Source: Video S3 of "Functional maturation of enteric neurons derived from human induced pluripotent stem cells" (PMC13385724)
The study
The authors differentiate human induced pluripotent stem cells (iPSCs) into enteric nervous system cells, the neurons and glia of the gut wall, and use gene expression, immunostaining and live calcium imaging at successive ages to examine how the cultures develop.

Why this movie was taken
It is part of the tests with neurotransmitter receptor agonists. A living culture at day 43 of differentiation (label D43) is loaded with the dye Fluo-4 AM (shown in grey, brighter when intracellular calcium rises). DMPP, an agonist of nicotinic acetylcholine receptors (10 µM), is applied locally for 10 s, from 00:10 to 00:20, with a label at top right. The dish is otherwise perfused with HEPES solution, at 37 °C. Widefield fluorescence, 20x objective, one field, 2 frames per second for 1 min; clock at top left (mm:ss). Cells are not marked by type. Which of the two iPSC lines is shown is not stated for the movie; no scale bar is visible in the frames supplied.

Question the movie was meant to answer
Does calcium in the cells change when DMPP is applied, and if so in which cells, when, and for how long?

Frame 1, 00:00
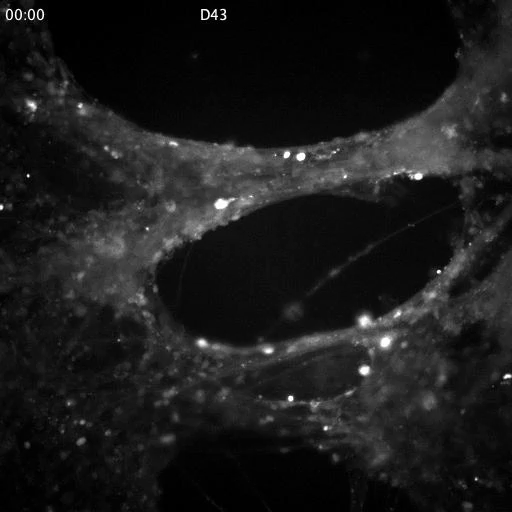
These enteric neurons and glia, derived from human iPSCs, have gathered by day 43 into thick cords and sheets around cell-free gaps, and a thin, beaded process, probably a neurite or small neurite bundle, bridges the central gap. The arrangement recalls the ganglia and connecting strands of the gut's own plexuses, though without cell-type markers I cannot tell neurons from glia here.

In the gut, acetylcholine carries much of the fast transmission between enteric neurons. It opens nicotinic receptors, which are cation channels; the neuron depolarises, and calcium enters through voltage-gated channels and, to a degree that depends on subunits, through the receptors themselves. DMPP will mimic that step, testing whether these cells have working nicotinic receptors coupled to calcium entry. A direct response should start within a second or so of the drug's arrival; later responses could be relayed by synapses or, in glia, by signals such as ATP released from active neurons.

The culture is now at its pre-drug baseline. Fluo-4 gives a dim, diffuse signal through the cords, where brightness also reflects tissue thickness and dye loading. The few intensely bright, rounded bodies are probably dying cells or debris holding excess dye or calcium, but only their behaviour over time can show whether any are active neurons.

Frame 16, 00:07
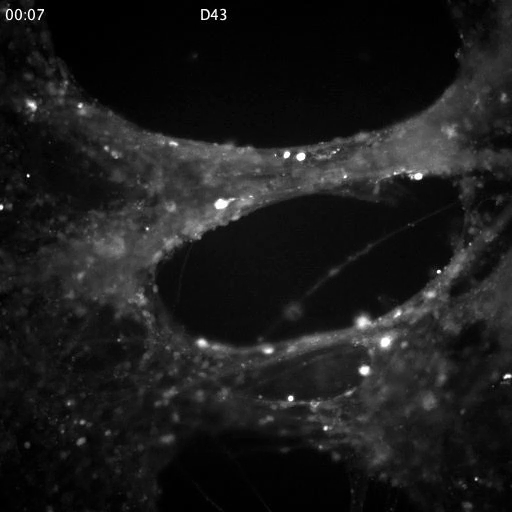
The culture is mostly at rest: over these seven seconds before DMPP, the cords, the beaded neurite and nearly all cell bodies hold a steady Fluo-4 signal, and no calcium wave crosses the sheets. One small cell is an exception. In the sheet just below the lower rim, near the central gap's narrow end, it brightens by nearly a fifth within half a second at 00:02, decays over several seconds, and steps up again, by about a tenth, at 00:07. A sharp rise with a slow decay is what brief firing would produce, so this is probably a spontaneously active neuron, though a glial transient is not excluded. Its neighbours do not follow, so spontaneous activity is sparse and uncoordinated, and the rest of the field gives a usable baseline for DMPP.

The intensely bright, rounded bodies keep a nearly constant signal, which fits dying cells or debris better than neurons firing in bursts, though a live cell with sustained high calcium is not excluded. One at the lower rim of the central gap shifts slightly without a clear change in brightness; it is probably loosely attached and nudged by the perfusion.

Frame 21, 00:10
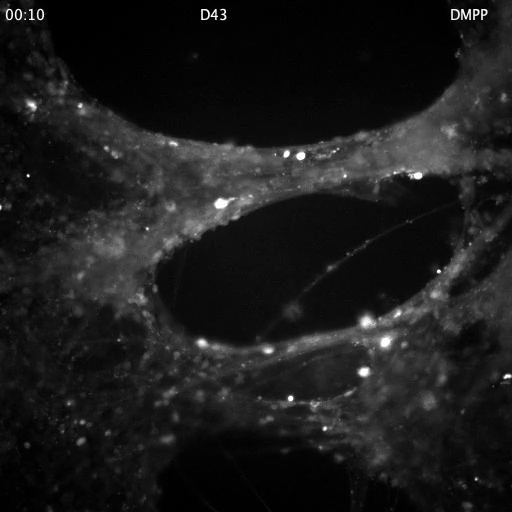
The culture has just met the first push of the DMPP application, and so far the visible response is mechanical. Within about half a second of the label appearing, the beaded neurite spanning the central gap bows sideways, and the rounded body on the gap's lower rim shifts again, while the thick cords hardly move. Probably the local stream bends the free-hanging process, held only at its ends, whereas the cords are anchored by adhesion and bulk. The neurite's beads look sharper and brighter, but the bending probably brought them into focus, so this is not good evidence of calcium entry.

No cell body or cord shows a clear Fluo-4 rise yet. That does not argue against functional nicotinic receptors: the drug may still be reaching them, and calcium needs time to build up in the cell body. The movement adds a caution, since some enteric neurons are mechanosensitive: flow itself could contribute to a later response.

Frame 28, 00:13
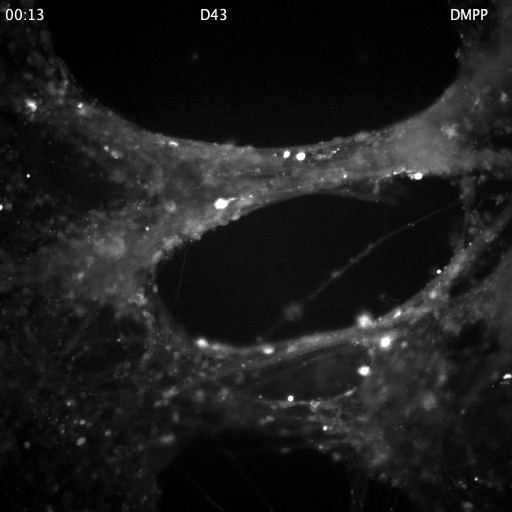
The culture is just beginning to answer DMPP, about three seconds after the label appears. In the last half second or so, a small cell body at the margin of the lowest gap brightens by about a quarter, a neighbour on the strand along that gap by about a tenth, and the broad junction of the upper cord, beside the beaded neurite's upper anchorage, by a few per cent. These bodies brighten in place, so Fluo-4 is probably reporting calcium entry: the drug opens nicotinic cation channels, the cells depolarise, and voltage-gated calcium channels follow. The delay since 00:10 is long for an ion channel and probably reflects mainly the time the drug takes to reach the cells. Most of the tissue is still at baseline.

The beaded neurite meanwhile swings back from its first bow, mostly within the first second, and settles slightly beyond its resting course, toward the lower rim. Probably its own tension and a steadier stream have reached a new balance. Its beads blur and dim as it moves, while another fine process at the gap's far end sharpens, which supports focus, not calcium, as the cause of the beads' earlier brightening.

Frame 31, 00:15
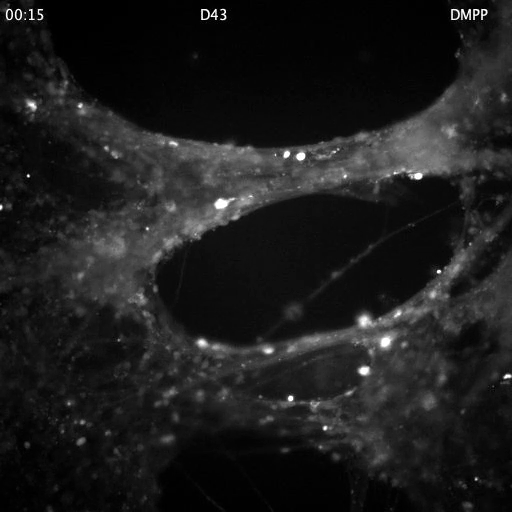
The culture is now clearly responding: over about a second and a half, calcium rises in separate cell bodies and in the cords together. The junction of the upper cord is nearly a fifth above baseline, the small cell at the lowest gap's margin about two thirds, and its neighbour on the adjoining strand about half. Another cell, in the sheet on the far side of that gap, goes from no change to about 60% within the last second. Cells far apart rise almost together, which fits an agonist reaching many cells better than a wave passed slowly from one to the next. Cells that respond directly to DMPP are probably neurons; in mouse enteric cultures glia respond to it only later, after the neurons [PMC3801083].

The rise is not a mechanical effect: the beaded neurite holds almost still, the first jolt passed seconds earlier without a rise, and the cells stay in place. A very fine strand from the upper cord to the beaded neurite has become faintly visible since 00:13. Because that neurite is now displaced toward the lower rim, the strand has probably been pulled taut or into focus, so I do not count it as a calcium signal. The bright rounded bodies stay constant.

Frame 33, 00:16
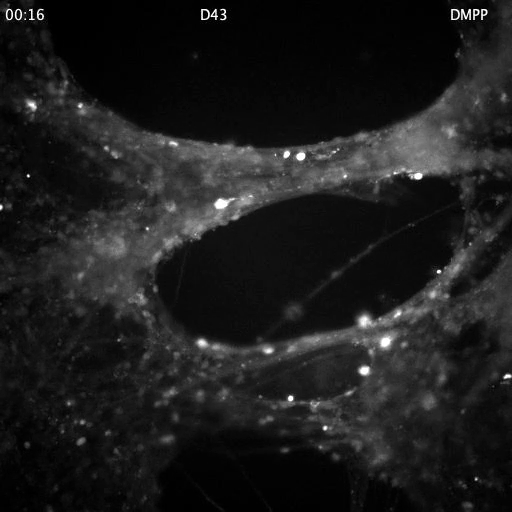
The response is spreading and strengthening: nearly six seconds into DMPP, Fluo-4 is rising through the whole upper cord, its branches, the lower rim and many bodies in the sheets. The junction reaches about a quarter above baseline. The cord beside the central gap's narrow end, barely responding at 00:15, has reached nearly a tenth, so its rise lags the junction's by roughly a second. A small cell on the lower rim near the neurite's upper anchorage is only now starting.

That lag could come from the drug front crossing the field, from slower penetration into thick tissue, or from excitation passed along the cords by synapses; the movie cannot separate these. The broad brightening of the cords sums many overlapping cells and processes, with out-of-focus light, so it does not show that every cell there responds. The separate bodies are better evidence, and they differ: the cells at the lowest gap are already up by about three quarters, while others have hardly moved. Functional nicotinic receptors coupled to calcium entry are therefore present in many cells, in unequal degree or with unequal access to the drug. The beaded neurite barely moves.

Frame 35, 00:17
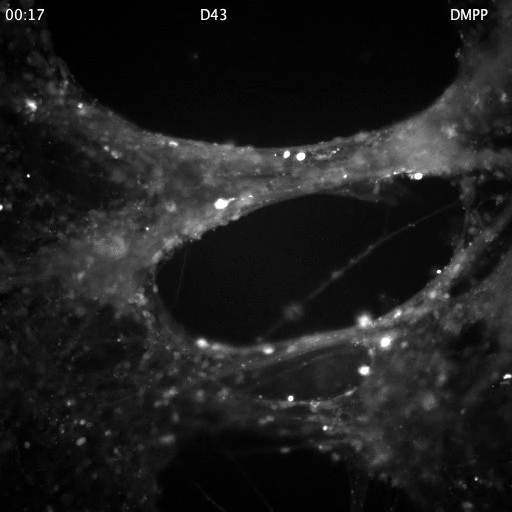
The culture is still recruiting cells about seven seconds into DMPP. A small cell on the lower rim near the beaded neurite's upper anchorage, scarcely above baseline a second and a half ago, climbs to about two thirds above it, and another in the outlying sheet passes one half. The upper cord's junction reaches about a third, and the cells that started first are slowing as they near their maximum.

Such staggered, steep starts show that the response is made of separate cells and not one uniform glow. Cells could start late because the drug reaches them later, because they need more agonist to reach firing threshold, or because they are driven by neighbours already active. All would be expected in a network of nicotinic neurons.

The beaded neurite shifts only marginally, and the very fine strand reaching it from the upper cord stays faintly visible, so movement cannot account for the rise. The very bright rounded bodies hold nearly steady; near saturation, they could hardly report calcium anyway.

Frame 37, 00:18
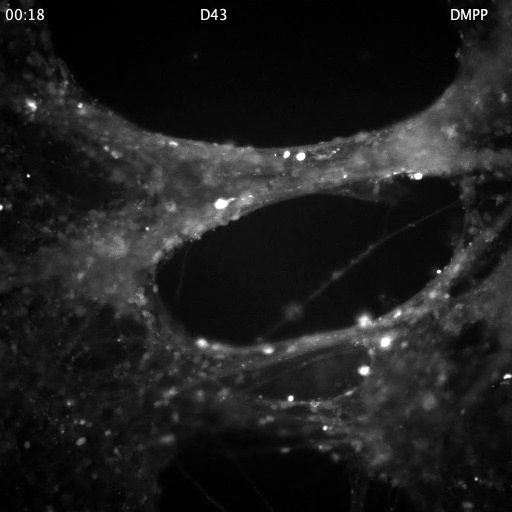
The response is reaching its plateau about eight seconds into DMPP. The junction of the upper cord levels off nearly 40% above baseline, and many separate cell bodies stand 75 to 95% above it. A late starter in the outlying sheet is still climbing past one half. Averaged over all the tissue, much of it out-of-focus or unresponsive, the rise is only about 8%, which is why it is easy to miss by eye.

A plateau means calcium entry and removal now roughly balance. The receptors or the channels behind them are therefore still admitting calcium several seconds after the rise began, so if nicotinic receptors are desensitising, they have not yet shut the response down. In mouse myenteric ganglia most cholinergic neurons answer a similar 10 s, 10 µM DMPP pulse, usually peaking within 5 s and largely through receptors containing α3 and β4 subunits [PMC8365335]. A similar receptor here is a reasonable guess, but only a blocker could show it.

The beaded neurite keeps its displaced shape and position.

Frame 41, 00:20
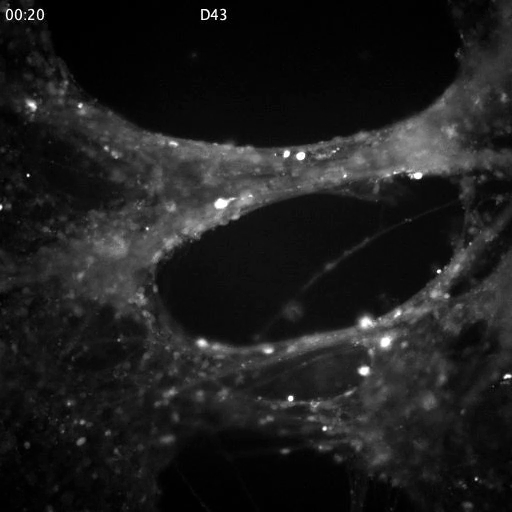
The culture ends its DMPP exposure at full response: the upper cord's junction stays nearly 40% above baseline, many cell bodies are 75 to 110% above it, and the last starters have caught up. The response does not sag over these two seconds, so depolarisation and calcium entry are being sustained while the drug is still present.

The new event is mechanical. When the label disappears at 00:20, the beaded neurite bows toward the upper cord within one half-second frame, further than at the first jolt. The loosely attached body on the lower rim shifts slightly, and the fine strand reaching the neurite from the upper cord fades. Probably the local stream changed as delivery switched back to HEPES, upsetting the balance of flow and tension on the free-hanging process. The jolt brings no broad further rise in the responding cells, which again separates the calcium response from movement.

If the drug takes seconds to arrive it should also take seconds to leave, so the decline is not expected at once.

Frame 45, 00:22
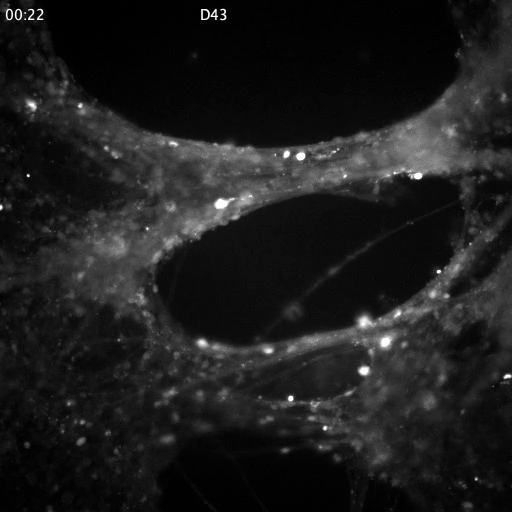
The response begins to decline as DMPP washes out: by 00:22 the upper cord's junction has fallen from nearly 40% above baseline to about 30%, and most responding bodies have started down. The start of the fall lags the end of delivery by a second or two, much as the rise lagged its start, so calcium is probably following the drug's presence at the cells.

One cell does the opposite. In the sheet bordering the lowest gap, a dim cell that rose by less than a tenth during DMPP creeps up from 00:20 and then more than doubles its signal within half a second at about 00:21, just as its neighbours decline. Its whole outline lights up in place. So late and abrupt a rise fits a secondary response: in enteric cultures glia respond after neurons, through ATP [PMC3801083]. A late-firing neuron, or one answering the change in flow, is also possible, since the cell carries no marker.

The beaded neurite recoils from its bow, mostly within half a second, and then creeps back toward its resting course.

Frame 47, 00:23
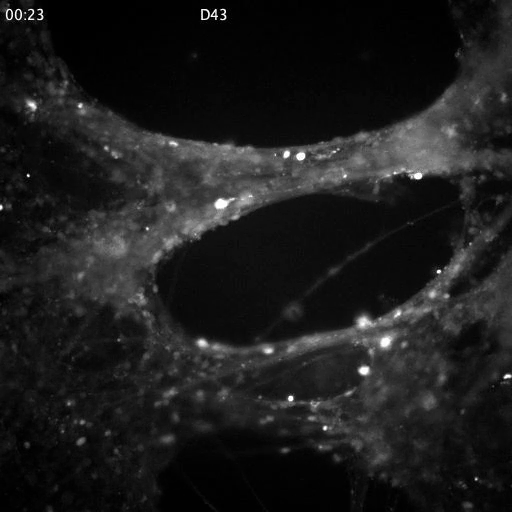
Calcium continues to fall in the directly responding cells about three seconds into washout. The upper cord's junction is down to about a quarter above baseline, while separate bodies such as those on the lower rim and at the lowest gap are still 60 to 100% above it. Pumps and exchangers are removing calcium now that nicotinic drive is weakening. The cords fall in parallel with the bodies, with no rebound.

The late cell in the sheet bordering the lowest gap keeps most of its new signal and is only beginning to decay. A sharp rise with a slow fall resembles release from internal stores, as ATP acting on glial receptors would cause, but a burst of firing can leave the same shape. It remains an isolated cell: no wave spreads from it.

The beaded neurite has almost returned to its resting course, and its beads neither brighten nor fade clearly, so the mechanical disturbance has settled.

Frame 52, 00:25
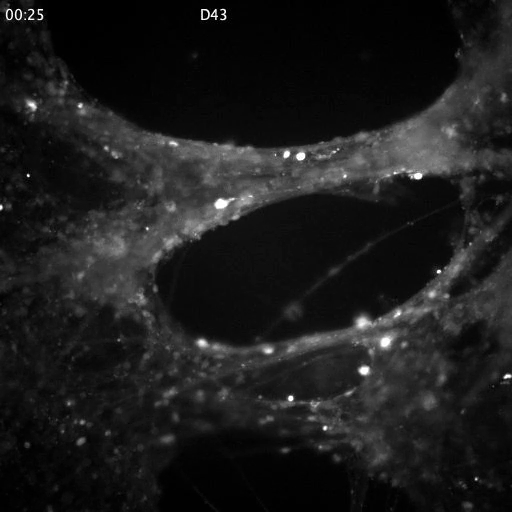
The response is about half gone five seconds into washout: the upper cord's junction has dropped to about a fifth above baseline, and most responding bodies have fallen to between a third and three quarters of their peak. The fall is smooth and roughly simultaneous across the upper cord, lower rim and sheets, as expected if the drug clears from the whole field together and each cell then extrudes its calcium.

Cell bodies lag the cords a little. Whether that reflects slower calcium clearance in cell bodies, stronger loading or lingering DMPP cannot be told here. The late cell bordering the lowest gap is also decaying, but is still about double its resting signal.

No second wave follows. Apart from that one cell, relayed activity after the main response is not evident, although glia that responded weakly or within the thick cords would be hidden beneath the neurons' decaying signal. The beaded neurite keeps its shape and position.

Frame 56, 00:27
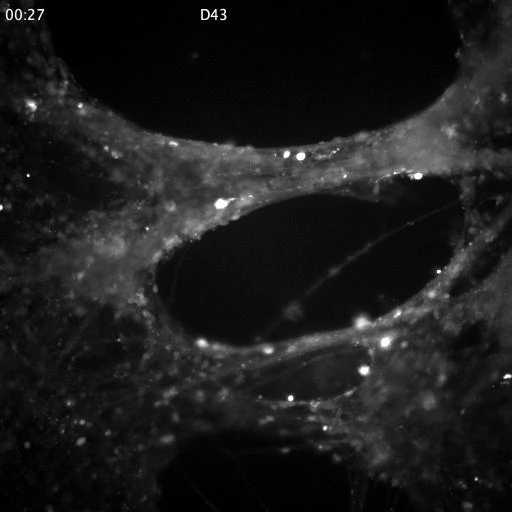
Recovery continues about seven seconds into washout. The upper cord's junction is about a tenth above baseline, the cord beside the gap's narrow end is almost back, and the slowest separate bodies still hold about one to two thirds of extra signal. The cells thus show working calcium handling: they carried a large load for seconds and are returning smoothly.

One small body on the rim near the gap's narrow end departs from this. It rose modestly with its neighbours during DMPP, but as they fall it keeps brightening and is now about 15% above its start. It stays in place, so a slow, sustained calcium rise in a single cell is possible, though a small change in depth or dye leak could mimic one. It lies beside the anchorage of a fine process that bowed after the 00:20 jolt, so a mechanical cause also deserves consideration.

One very bright body on the upper cord tapers into a short process and could be a neuron rather than debris. Its signal is constant, but it is close to saturation, so it says little either way.

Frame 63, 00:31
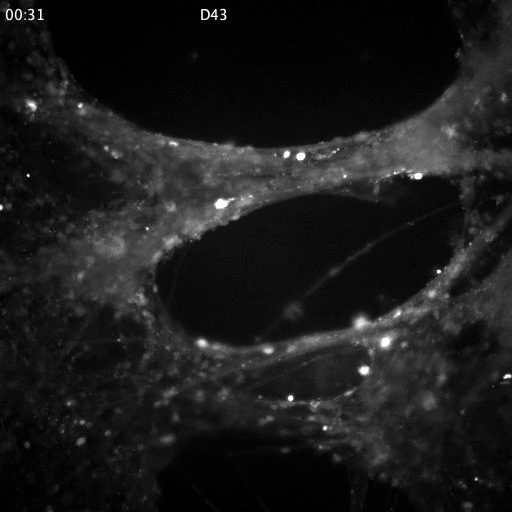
The culture is close to its resting state eleven seconds into washout. Averaged over the tissue, Fluo-4 is back at baseline, the upper cord's junction is only a few per cent above it, and single bodies retain between about a sixth and two fifths of extra signal. The response at tissue level has therefore lasted about 17 seconds from its first rise near 00:13, with the slowest cells still finishing.

Complete recovery after a strong load speaks for cell health: membranes hold the dye, and pumps and exchangers restore calcium. It also makes excess drug toxicity unlikely over this time.

Two cells keep their own time. The late responder bordering the lowest gap has decayed to about 60% above rest. The small body on the rim near the gap's narrow end still climbs slowly, now about a fifth above its start. The beaded neurite and the processes under the upper cord stay in place.

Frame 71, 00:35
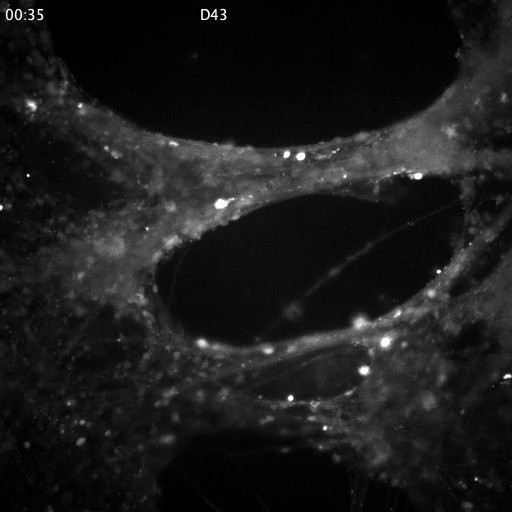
The DMPP response is essentially over fifteen seconds into washout: the upper cord's junction is at baseline, and most separate bodies are within a fifth of theirs. The late responder bordering the lowest gap is down to about a quarter above rest, while the small body near the gap's narrow end has climbed to nearly 30% above its start.

Spontaneous activity is visible again against this quiet background. The small cell in the sheet below the lower rim that fired before the drug steps up sharply at 00:34, by roughly a seventh, and again at 00:35. Its neighbours do not follow. So at least one cell in this field is active without agonist both before and after the pulse, and its activity survives strong nicotinic stimulation of the tissue around it.

The contrast is useful. DMPP raised calcium in many cells together, over seconds, whereas spontaneous events are sharp and confined to one cell. The beaded neurite stays in place.

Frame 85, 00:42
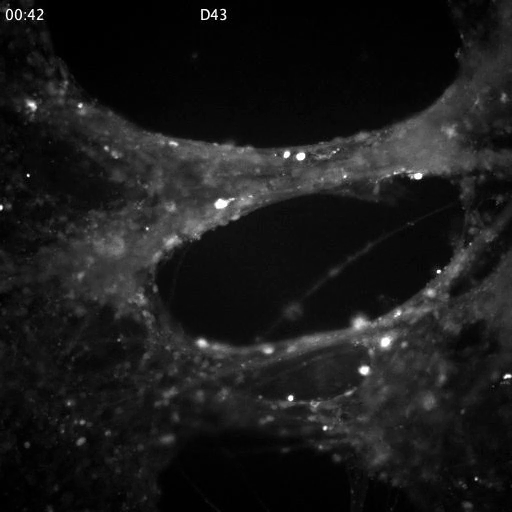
The culture is back at rest twenty-two seconds into washout. Cords and junction sit slightly below their starting signal, which at this uniform, gradual pace is probably dye bleaching, and nearly all responding bodies have recovered. The late responder bordering the lowest gap has almost finished its decay. No second response or wave has begun.

The small body on the rim near the gap's narrow end stands about a third above its start and now levels off, so it has neither recovered with its neighbours nor continued to climb. If this is calcium, one cell has moved to a new, higher set point, as can happen in an injured or persistently depolarised cell. The neighbouring fine process remains bowed, so a slipped attachment altering that cell's height or stretch is also plausible.

The beaded neurite and the small processes under the upper cord stay in place.

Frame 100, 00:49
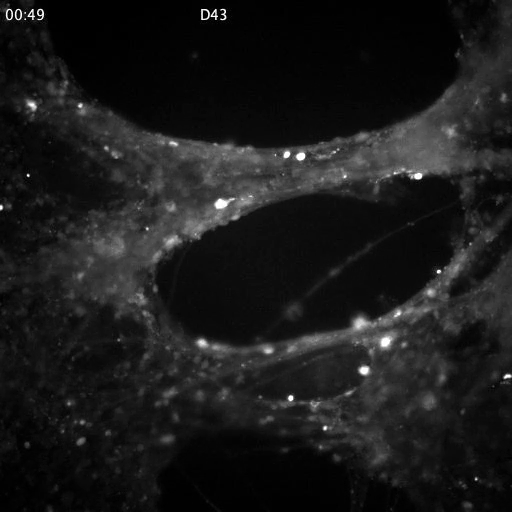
The culture did not clearly change over these seven seconds. Twenty-nine seconds into washout, cords and cell bodies hold their resting Fluo-4 level, no wave starts, and the small body near the gap's narrow end keeps its raised signal. The response to DMPP has therefore left no broad after-effect.

The beaded neurite stays in place with the rounded swelling near its lower end, which may be a large varicosity or a small attached cell body, blurred because it lies out of focus. It lies clear of the thick tissue, so calcium entry in it should have stood out. Yet neither beads nor swelling brightened clearly while the cords responded; the few per cent seen then could be scattered light from them. Either its parent cell lacks enough nicotinic receptors, or the signal in so thin and blurred a process is too small to read. It shows that the response was widespread but not demonstrable in every structure.

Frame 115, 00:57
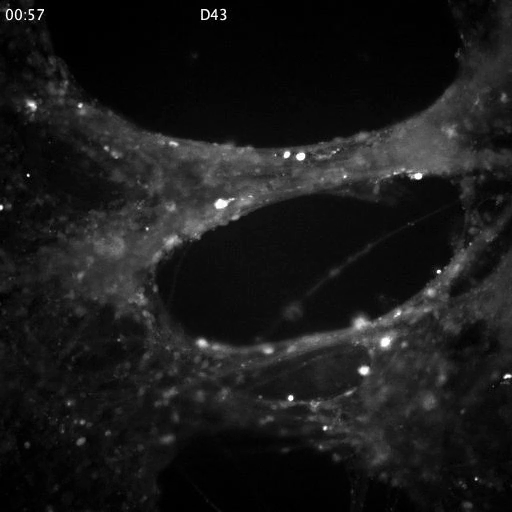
The resting culture shows scattered spontaneous activity in these eight seconds, up to thirty-seven seconds into washout. A cell in the dense sheet beside the lowest gap rises by about a fifth from 00:50 and has largely decayed by the end of the interval. The small active cell below the lower rim steps up again at 00:52, by nearly a quarter. At the far end of the upper cord, a small body that hardly changed during DMPP brightens from about 00:54 and is more than half above its earlier level by 00:56. Each event stays within one cell, and they do not coincide.

These events come long after the drug response ended and resemble the activity seen before it, so they are probably spontaneous. A slow after-effect of DMPP cannot be excluded for the cells that were quiet earlier. They show that some cells at this age generate calcium signals on their own, but without synchronised network bursts. Cords and the beaded neurite otherwise remain at rest.

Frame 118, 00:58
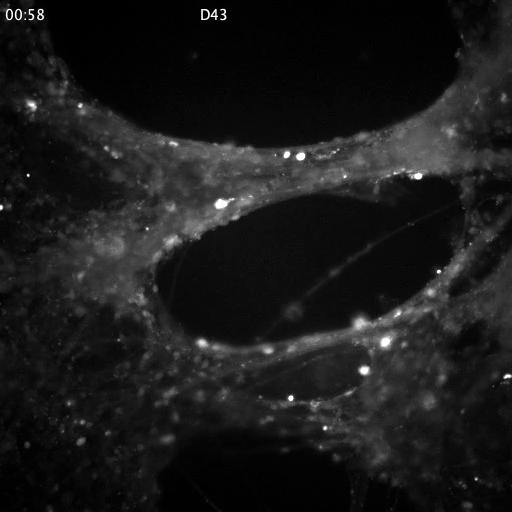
The culture hardly changes in this last second. Cords and junction stay at rest, while the small active cell below the lower rim makes another slight step, and the body at the far end of the upper cord keeps the higher signal it reached at 00:56. The beaded neurite and its swelling neither move nor brighten.

For cholinergic signalling, what the movie has tested is one arm only. DMPP selects nicotinic receptors, so the large response says nothing about muscarinic receptors, through which acetylcholine can slowly excite enteric neurons and act on other cells. Nor does it show that the cells release acetylcholine onto each other: an applied agonist reveals receptors, not synapses. A nicotinic blocker would establish the receptor, and repeating the pulse with sodium channels blocked would separate direct calcium entry from firing and relay.

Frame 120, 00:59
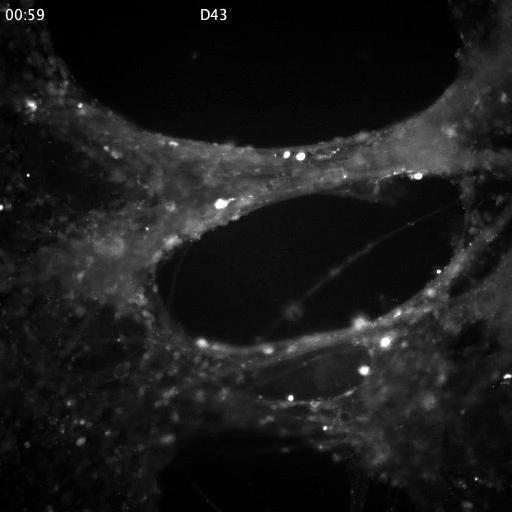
The culture ends the minute at rest, with calcium in the cords and nearly all cell bodies back at baseline. The body at the far end of the upper cord and the one near the central gap's narrow end remain bright. The beaded neurite and the tapered bright cell on the upper cord neither move nor change.

Across the minute, DMPP produced a broad, reversible calcium rise that began about three seconds after the label, reached its plateau after about eight, and was half gone five seconds after delivery ended. By day 43 many of these cells therefore carry working nicotinic receptors coupled to calcium entry, probably mostly neurons. Which cells are neurons, and how much of the signal was direct or relayed through the network, remains open. Comparing the same pulse at other ages would show when this competence appears.

